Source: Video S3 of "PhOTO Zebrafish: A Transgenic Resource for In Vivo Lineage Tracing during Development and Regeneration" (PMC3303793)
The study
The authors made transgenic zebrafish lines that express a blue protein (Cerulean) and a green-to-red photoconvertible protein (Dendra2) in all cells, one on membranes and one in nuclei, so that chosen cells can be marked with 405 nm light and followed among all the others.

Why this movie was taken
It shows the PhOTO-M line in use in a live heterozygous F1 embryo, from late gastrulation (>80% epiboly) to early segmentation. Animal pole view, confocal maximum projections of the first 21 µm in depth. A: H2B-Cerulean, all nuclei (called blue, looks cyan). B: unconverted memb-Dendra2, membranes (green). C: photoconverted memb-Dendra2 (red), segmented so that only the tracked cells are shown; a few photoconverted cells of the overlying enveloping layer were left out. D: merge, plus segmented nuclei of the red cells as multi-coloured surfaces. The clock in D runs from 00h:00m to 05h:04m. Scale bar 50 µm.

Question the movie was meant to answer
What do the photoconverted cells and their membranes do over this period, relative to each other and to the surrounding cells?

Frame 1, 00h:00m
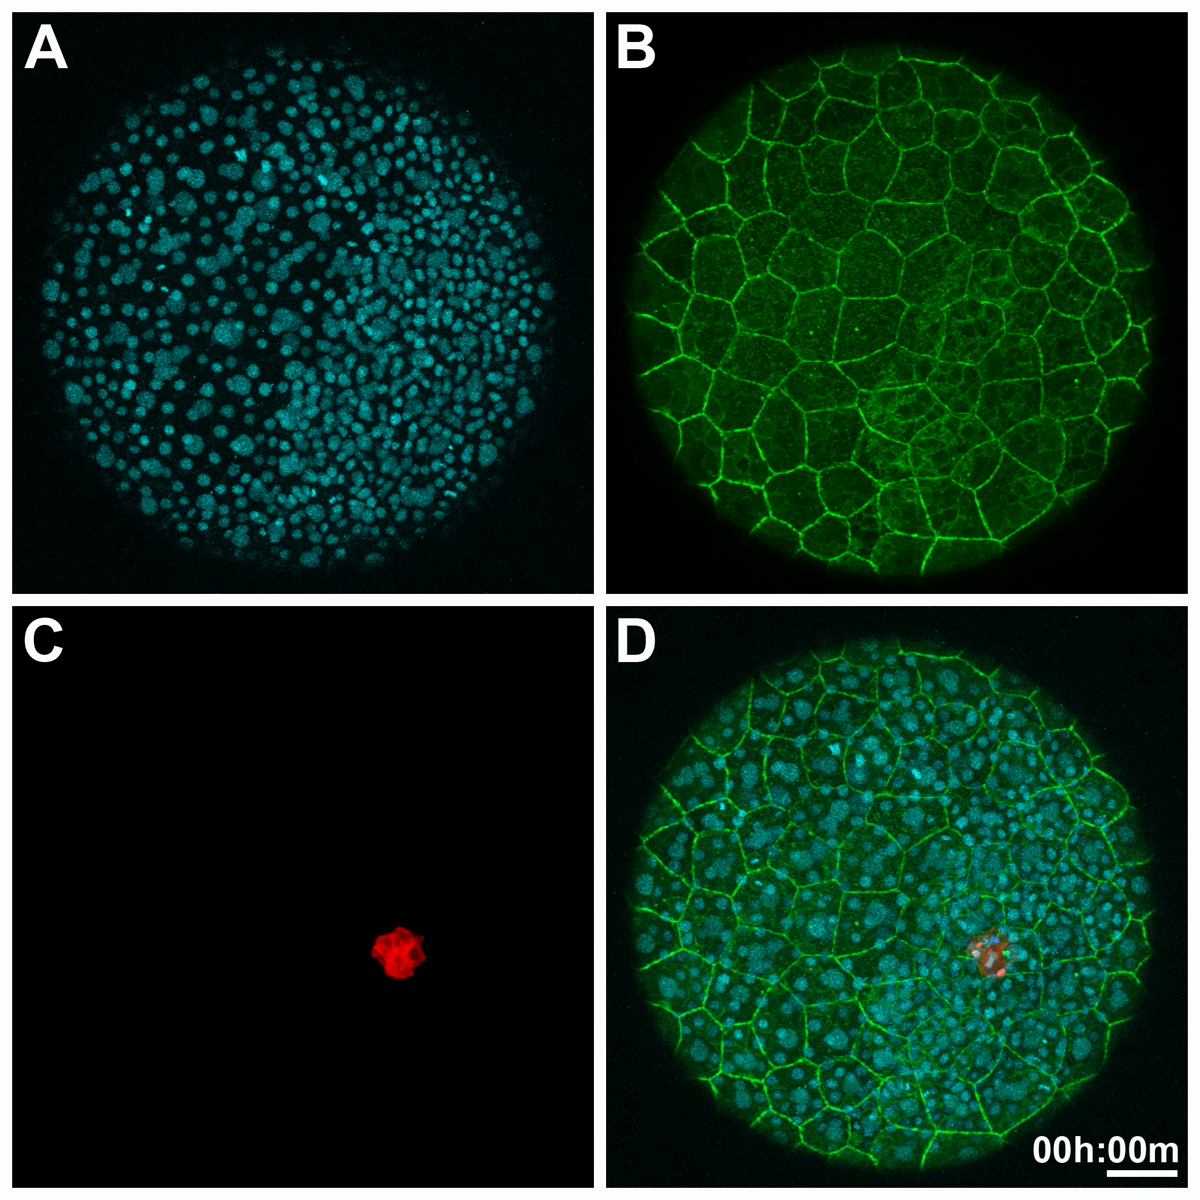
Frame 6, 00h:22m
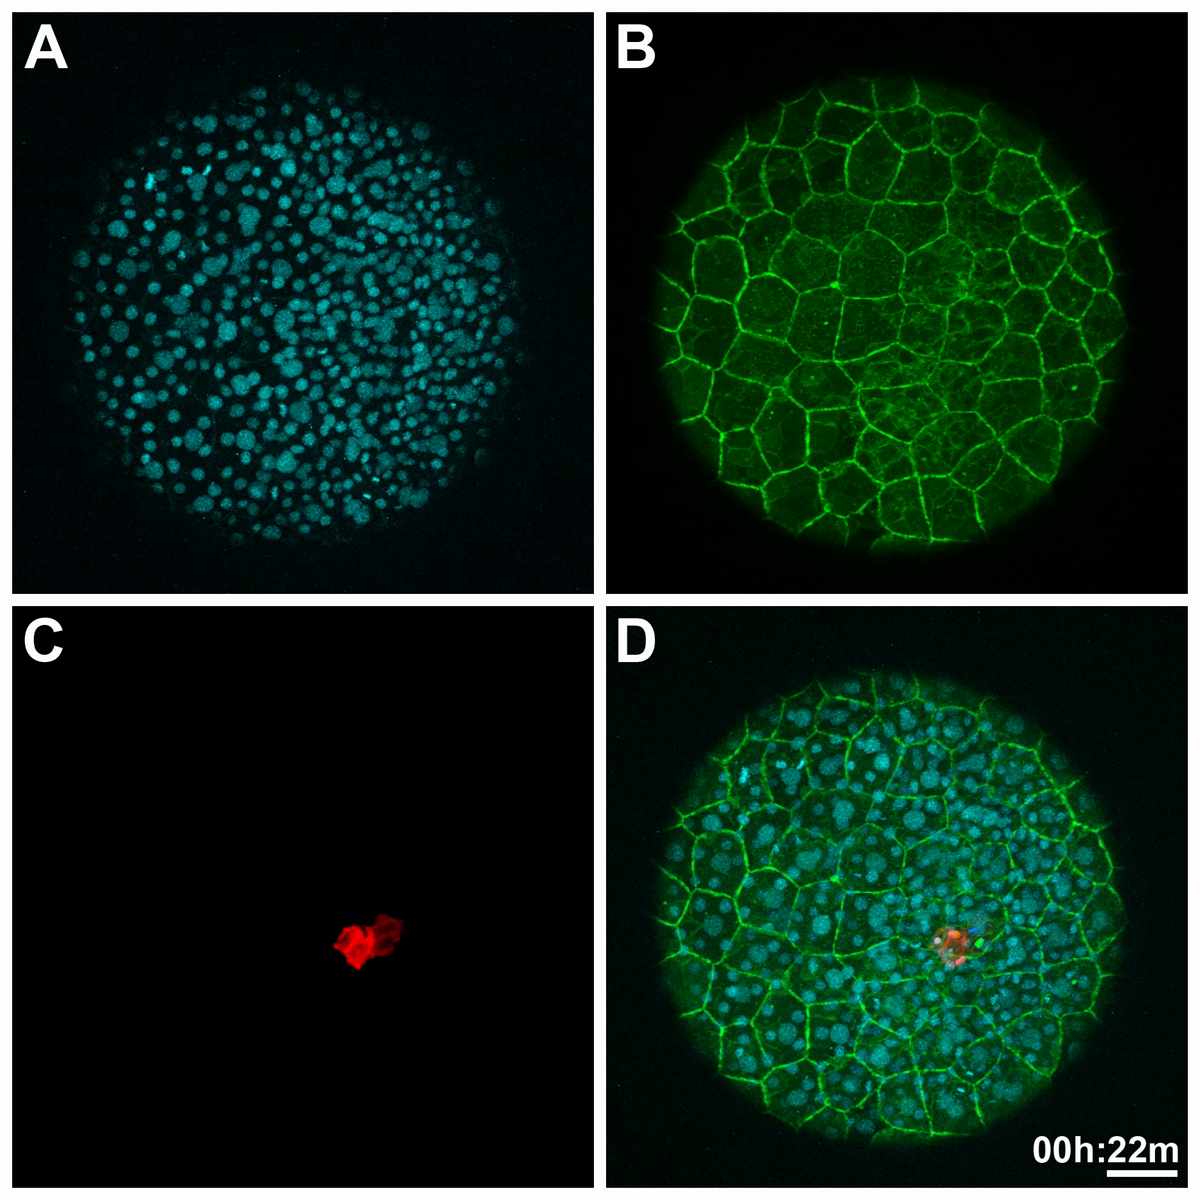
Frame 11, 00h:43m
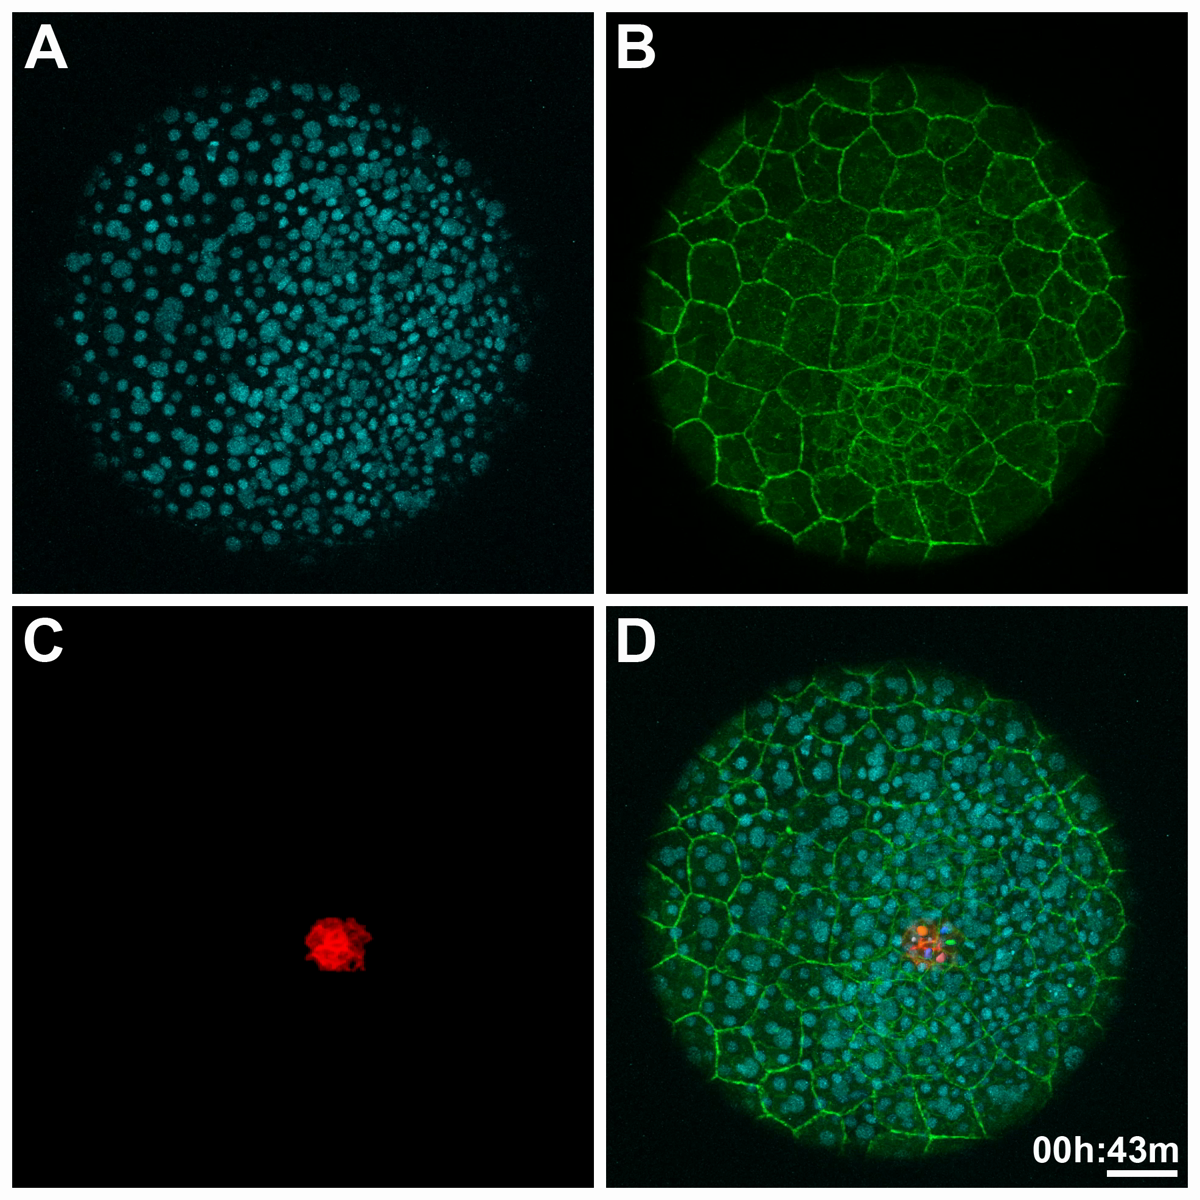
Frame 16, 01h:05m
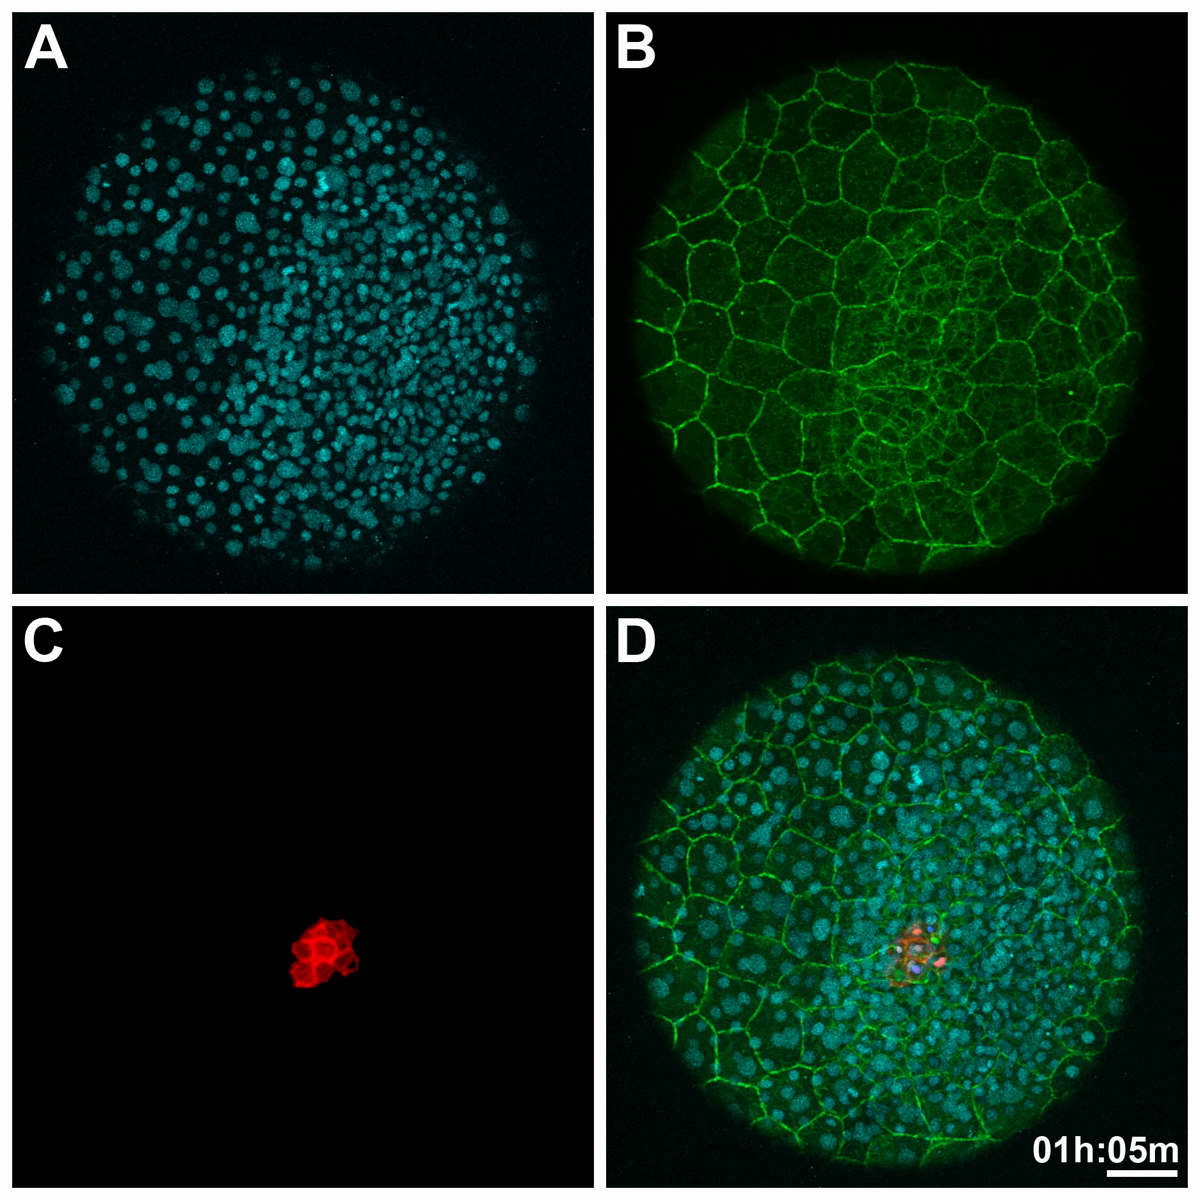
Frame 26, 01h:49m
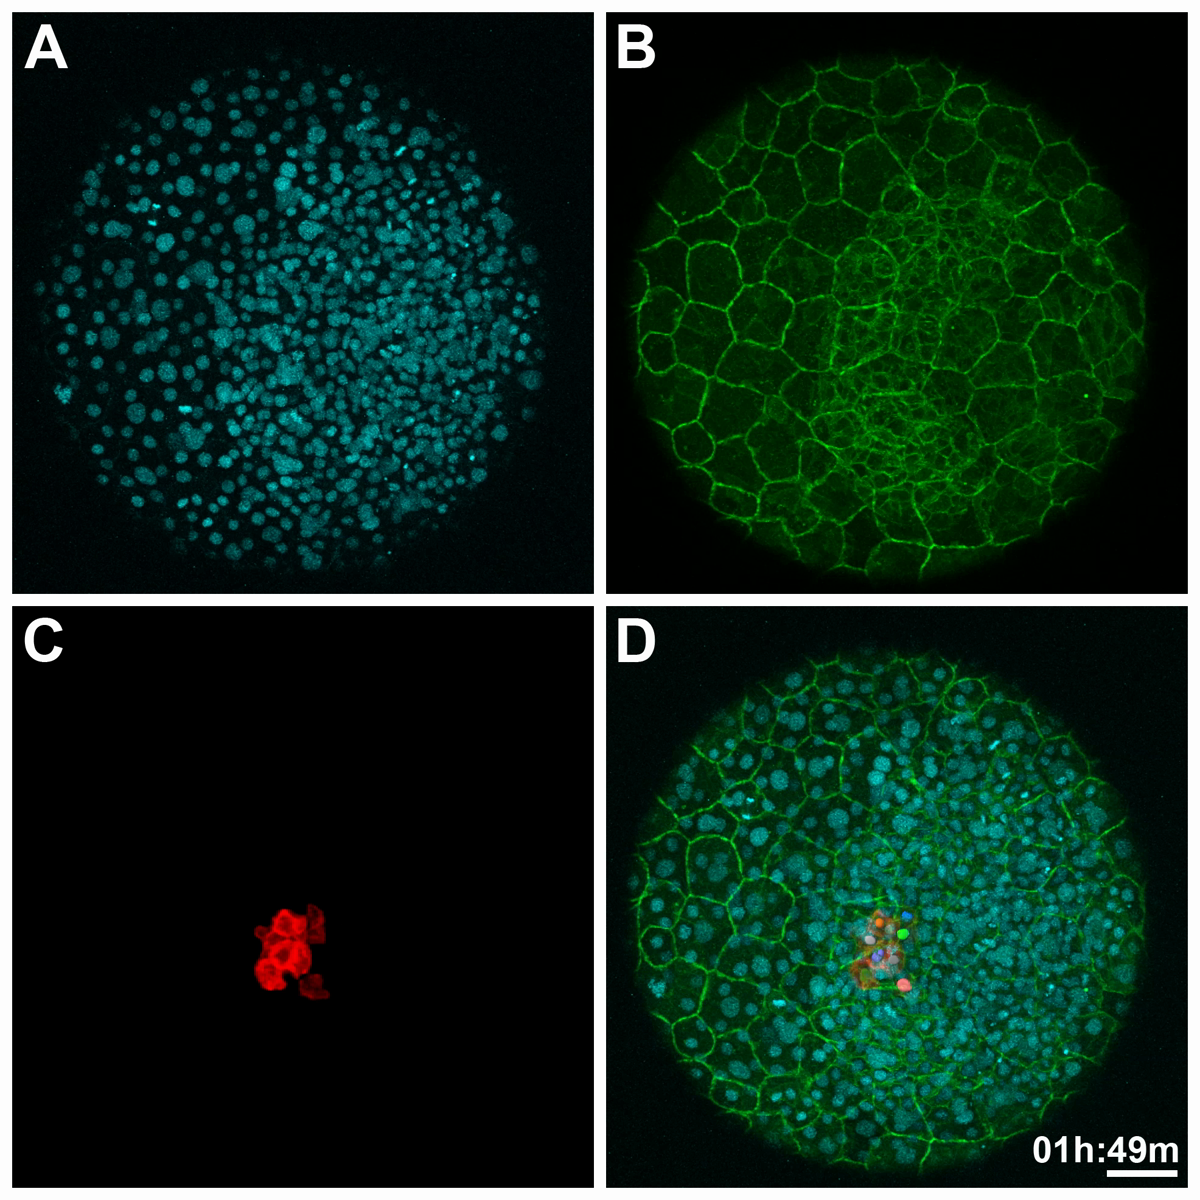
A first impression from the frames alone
A compact patch becomes a broken band around the front of the brain, spreading across the body axis instead of converging. Frames: a round patch about 35-40 µm wide elongates along the front of the nuclear crowd, pulls into lobes by 03h:16m and spans about 170 µm along the front by 03h:59m, while still advancing. Spread along the front then pauses as cells move forward at unequal rates. Established: dorsal and neural cells at these stages generally converge toward the midline. Inference: ectoderm rimming the plate may follow a different rule, spreading tangentially, either stretched by the advancing brain or by active intercalation. Along-front spreading followed by forward spreading suggests two phases, not random scatter. Only one patch in one embryo was tracked.

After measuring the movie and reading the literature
Labelled patch ahead of the brain spreads sideways
In one live zebrafish embryo, a small clump of labelled cells near the front of the forming brain moved forward and drew out sideways into a broken band about four times as wide, as the authors already say in words; why it does so was not tested.

What could not be tested comes first. The claim that ectoderm rimming the brain plate follows its own rule needs a second patch inside the plate or far from it, and a fate marker. Neither exists here, and my measurement of flow in neighbouring tissue failed technically. Everything below concerns one patch in one embryo.

At the end of gastrulation the zebrafish axis narrows towards the dorsal midline. The first reader noticed a labelled patch at the front of the future head drawing out across the axis while moving forward. That is really there. The movie holds 15 time points, each shown for five frames. The patch starts about 39 x 38 um, reaches 165 um along the front by 03:59, and its centre advances about 186 um in all. The overlying enveloping layer hardly moves apart from one small shift with a focus change, so drift is not the cause. Using the authors' tracked nuclei, lateral separation grew in 27 of 28 pairs among eight founders between 01:05 and 03:59, and front-to-back separation in 21 of 28 (positions). Stretch is about 3.9-fold along the front and 1.4-fold across it. Labelled area only doubles while the founder field grows fivefold, so unlabelled cells come to lie between labelled ones.

Several results cut against a tidy story. There is no lateral stretch in the first 65 minutes, although the patch is already moving. The deformation includes strong shear and a few cells change order. The two proposed phases do not separate: widening stops after 03:59, but forward spread of central cells began by 03:37 and is flat again after 04:21.

The cause is open. The patch begins inside the dense nuclear zone and stays near its edge, so it is not clearly a separate rim. The other movies cannot help: S4 is the same embryo, and S1 and S2 contain no patch. Figure 3A, from another experiment, shows a wide transverse band a day after marking, which fits but lacks the steps between.

The source paper already reports the direction: its Figure 2 and Video S3 legends say a tight cluster moves in front of the head and apart laterally. Strain maps published in 2021 find ventral mediolateral expansion while the dorsal side compacts; a 2025 study maps the plate itself, which narrows.

My reading, inferred: the sheet around the advancing head expands sideways, with intercalation and arrival from below possible. Only numbers and timing go beyond print.

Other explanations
1) Active intercalation at the rim: the paper states short membrane extensions, labelled cells separate, and three order swaps are seen; 22 min sampling cannot show neighbour exchange. About 25% as main driver; untested.
2) Arrival from below: one labelled cell enters the imaged depth at 02:10 (Fig 2C), and two more nuclei first appear at 00:43 and 01:05. Unlabelled cells may arrive too. But the widest pair (blue, salmon) is present from 00:00, so arrival of labelled cells cannot make the span. About 15% as a main driver of the separation.
3) Isotropic scatter: disfavoured by 3.9x against 1.4x and 27 of 28 against 21 of 28 pairs.
4) Drift, focus, curvature or segmentation: EVL nearly fixed; mask and nuclei agree; curvature only foreshortens. Under 5%.
5) Division: at least one marked in Fig 2C, but stretch uses one position per founder.
6) A special rule for rim ectoderm, differing from plate: untested; no fate marker and no plate patch.

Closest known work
Nearest: PMC3303793 (source, opened in passages): same embryo, same statement in words; new here are only the numbers and timing.
PMC8481280 (opened, passages): strain maps from mid-epiboly to early segmentation (n=8 stated for the described pattern). Same: dorsal ML compaction with extensive ML expansion ventrally at 8-10 hpf, and ventral expansion near the head at 11 hpf. Differs: coarse domains, no labelled patch at the plate front; ventral AP compaction from 10.5 hpf.
PMC12227548 (opened, passages): anterior plate flows and strain to about 10 hpf. Differs: the plate narrows; cells around the animal pole, including ones ahead of the plate, move towards the approaching mesendoderm. That differs from the ventral-ward motion seen here and I could not align the stages.
PMC5749950 (opened, passages): backtracks placode cells to the plate border from 12 hpf. PMC7846805 (opened, passages): forebrain folds converge at 2-7 somites. PMC5826324 (opened, passages): eye-field cells move outward while other neural cells converge.

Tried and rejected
Flow of surrounding nuclei by block matching: mean peak correlation 0.25-0.41, median shifts near zero, never shown to recover the known patch motion, so it says nothing either way about neighbours. Density-threshold front: noisy, used loosely. First mask included borders and labels; extents discarded. Order test to 04:43 returned no value because one nucleus is missing. Two-phase reading: rejected as stated, because forward spread starts before the pause and both spreads are flat after 04:21. S1/S2 cannot test the claim. A patch inside the plate, the proposed refutation, does not exist in these data.

